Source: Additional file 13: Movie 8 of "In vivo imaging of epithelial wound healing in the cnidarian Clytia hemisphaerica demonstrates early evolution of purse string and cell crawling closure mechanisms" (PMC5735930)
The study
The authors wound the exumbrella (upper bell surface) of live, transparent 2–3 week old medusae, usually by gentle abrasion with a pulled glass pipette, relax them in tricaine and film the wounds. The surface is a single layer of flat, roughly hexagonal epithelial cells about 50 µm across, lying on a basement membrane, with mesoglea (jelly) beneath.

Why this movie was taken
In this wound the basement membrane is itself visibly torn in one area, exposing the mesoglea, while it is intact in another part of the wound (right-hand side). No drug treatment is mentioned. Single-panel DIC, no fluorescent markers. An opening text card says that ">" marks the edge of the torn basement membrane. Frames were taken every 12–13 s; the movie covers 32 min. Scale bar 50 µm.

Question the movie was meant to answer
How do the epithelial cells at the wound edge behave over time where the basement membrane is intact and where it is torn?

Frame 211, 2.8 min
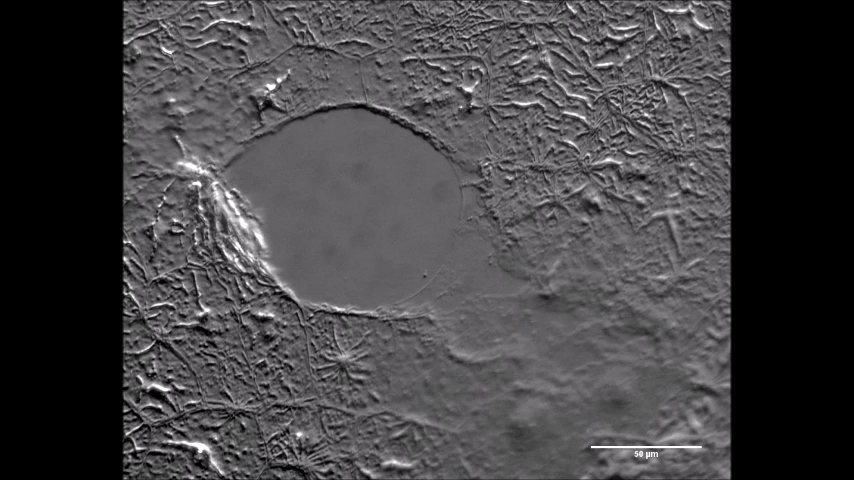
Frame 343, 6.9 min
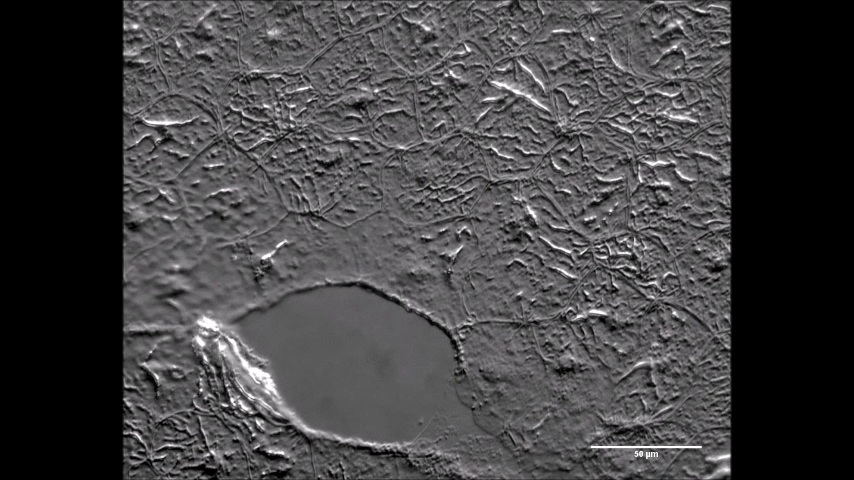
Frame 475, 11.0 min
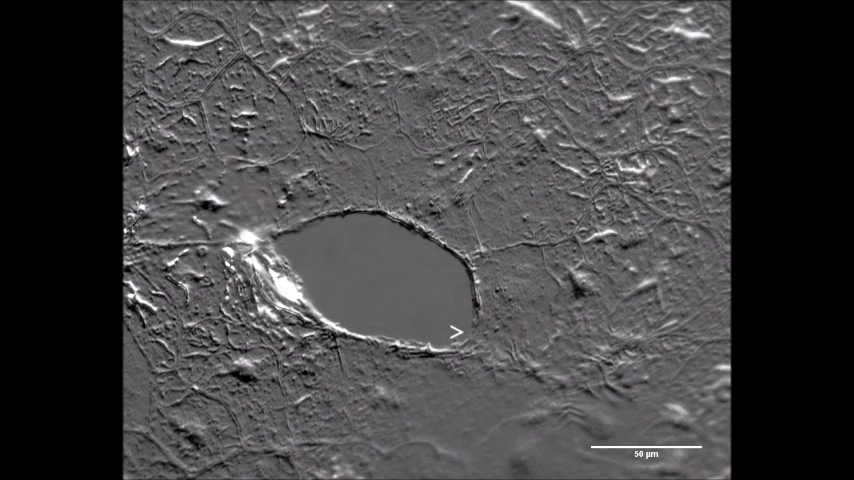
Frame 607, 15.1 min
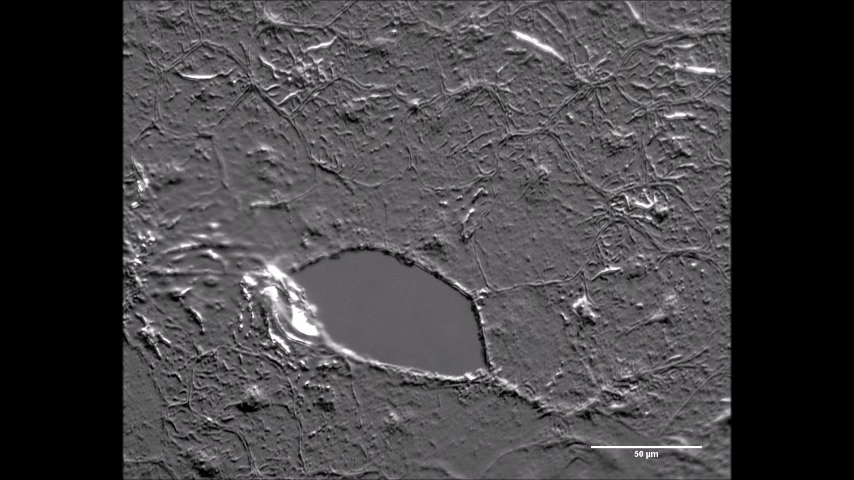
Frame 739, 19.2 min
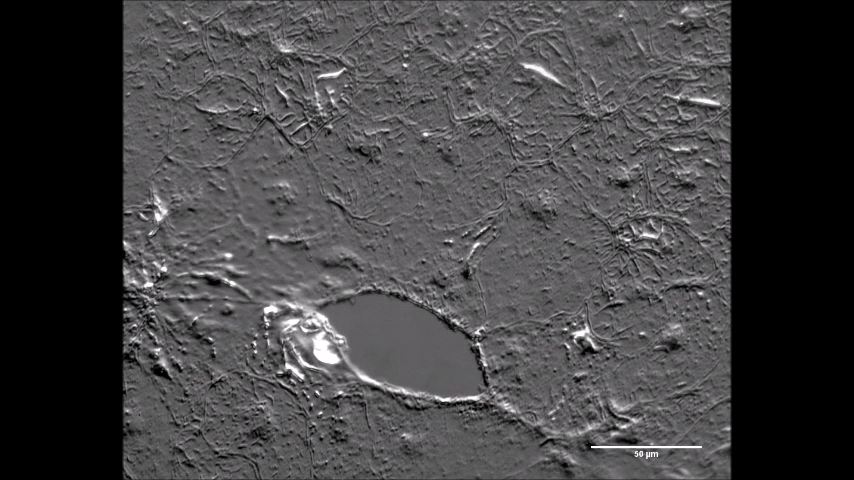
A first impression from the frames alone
The torn membrane itself may be drawn shut along with the cells. Seen: when cells reach the marked torn edge, the epithelial edge lines up with it. No lasting cell sheet is then seen spreading over mesoglea, yet the gap closes and leaves a gathered, star-like seam. Inference: if the cells stay attached to membrane, contraction should drag the torn membrane edges inward, so the final puckers could be folded membrane as well as folded cells. The repair would then close the matrix too, without first making a new one. Alternatively the cells slide off the membrane edge as the rim contracts; DIC cannot follow the membrane once it is covered.

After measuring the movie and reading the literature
Torn membrane edge may creep inward before cells arrive
In 2 of 2 jellyfish wounds with a visible basement-membrane tear, specks on or beside the bare torn edge moved about a tenth closer together before cells visibly covered them, which suggests that the tear shrinks a little, but the films cannot show that the membrane itself was pulled or that the tear ever closes.

When the surface layer of a jellyfish is torn along with the membrane beneath it, cells stop at the tear and the gap is pulled shut like a purse. The question is whether the torn membrane is pulled shut too. The deciding tests, a membrane label and a view of the membrane after closure, cannot be run on these films, and no certain fixed mark in the jelly was available.

The observation holds. The gap shrinks steadily, no lasting cell sheet spreads over the jelly, and a star-like seam remains. The paper reports this much.

Part of the interpretation can be tested, because the bare edge is visible as a fine line and carries specks. In the main movie the lower edge stayed still at first, then shifted inward by only 1-2 pixels, under 1 um. A speck clump beside the upper edge came 11% closer to a dot at the lower edge by the time cells reached it. Stage recentring left bare-membrane separations unchanged within 0.4 pixel.

Movie 2 contains a second, smaller tear. While bare membrane was still visible between marks and cells, three mark pairs on its margin each shrank 11%, and an off-tear pair did not change; later they reached 23-31%, when bareness is less sure. So margin marks converge in 2 of 2 wounds with a visible tear. These are two wounds, three marks in the second, and one off-tear pair.

Several results count against a simple dragging story. In the main movie the cell rim advanced several times farther than the edge beside it, and the line met the rim steeply instead of bending with it, so cells also seem to slide past. Separations beyond the tear shrank there as well, so the convergence is not specific to the margin, and the dot and nearest speck hardly changed. The dot stayed at the rim front rather than being overrun, but was then lost. The final puckers prove nothing: the same folds appear in a purse-string wound and over intact membrane. The marks are debris and may have been pushed by an unseen cell edge.

My commitment: the margin moves inward, about 65%; dragging explains most of the closure, about 35%. The cause, and any folding of membrane in the seam, are untested. The source paper does not address membrane motion in the parts read or in Figs 3 and 8. The nearest opened paper, a 2026 Clytia study, describes cells stretched over damaged membrane, the main rival. Staining laminin or collagen IV after closure would decide: a hole of original size would refute dragging.

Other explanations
1. Cells slide or stretch over a hole that keeps its size. For: rim outruns the edge in the main movie; the 2026 Clytia paper says contraction stretches cells over damaged membrane. Against: margin marks converge in 2 of 2 torn wounds. As the only process about 0.35; as a contributor likely.
2. Debris is moved over a fixed membrane by an unseen thin cell edge. For: marks are debris, not labelled. Against: in Movie 2 they move mainly along the margin, not straight ahead of the right-hand cell front; in the main movie the edge line itself shifts, though by only 1-2 px. About 0.25, overlapping with 1.
3. Tilt, focus or drift. Against: recentring changed bare-membrane separations by 0.4 px or less, and the one off-tear pair in Movie 2 did not shrink. One pair lies in one direction only, so a directional tilt is not fully excluded. About 0.1.
4. The whole jelly surface contracts and carries the membrane. For: convergence in the main movie is widespread. No certain fixed jelly mark exists; blurred spots in the gap are fixed on screen, so optical dirt. About 0.2; it would still move the margin.
5. Puckers show folded membrane. Not specific: similar puckers occur in a purse-string wound and over intact membrane.

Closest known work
Nearest opened: PMC13329811 (Mol Biol Cell 2026, Clytia; opened in part). Same animal and same kind of tear closed by actomyosin contraction; says contraction stretches cells over damaged membrane; the Fig. 5A legend marks the damaged edge at T0 and 3 min. That figure was not viewed. What is left as new: marks on the bare tear margin converge before visible cover, in 2 wounds.
PMC5735930 (source; opened): same movies, closure mode only.
PMC4309897 (opened by passages): keratinocytes over non-adherent gaps; forces on the substrate first point away from the gap, later into it. Same idea of pulling on the substrate at the gap edge; no tearable membrane.
PMC4799373 (not opened, search opening only): contractility deforms a fibroblast-collagen tissue as gaps close; not an epithelium on a basement membrane.
PMC5061546 (not opened, search opening only): C. elegans basement membranes and cells slide along each other and openings enlarge; developmental opening rather than closing.

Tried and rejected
Blurred gap spots as jelly reference: fixed on screen, optical dirt. First landmark tracking started at a wrong dot position; discarded and redone. In-gap speck and lower edge point in Movie 2: tracker jumped to the rim or follows dirt; not used. Automatic edge trace along vertical profiles failed for the edge; used only for the rim. The dot after about 517 merges with rim ruffles. Final puckers as sign of membrane folding: not specific. Top-left spike in the main movie: near early cell cover, excluded. The zero forward-backward errors in Movie 2 partly reflect the one-third-pixel grid, so true error is taken as at least 0.33 px.

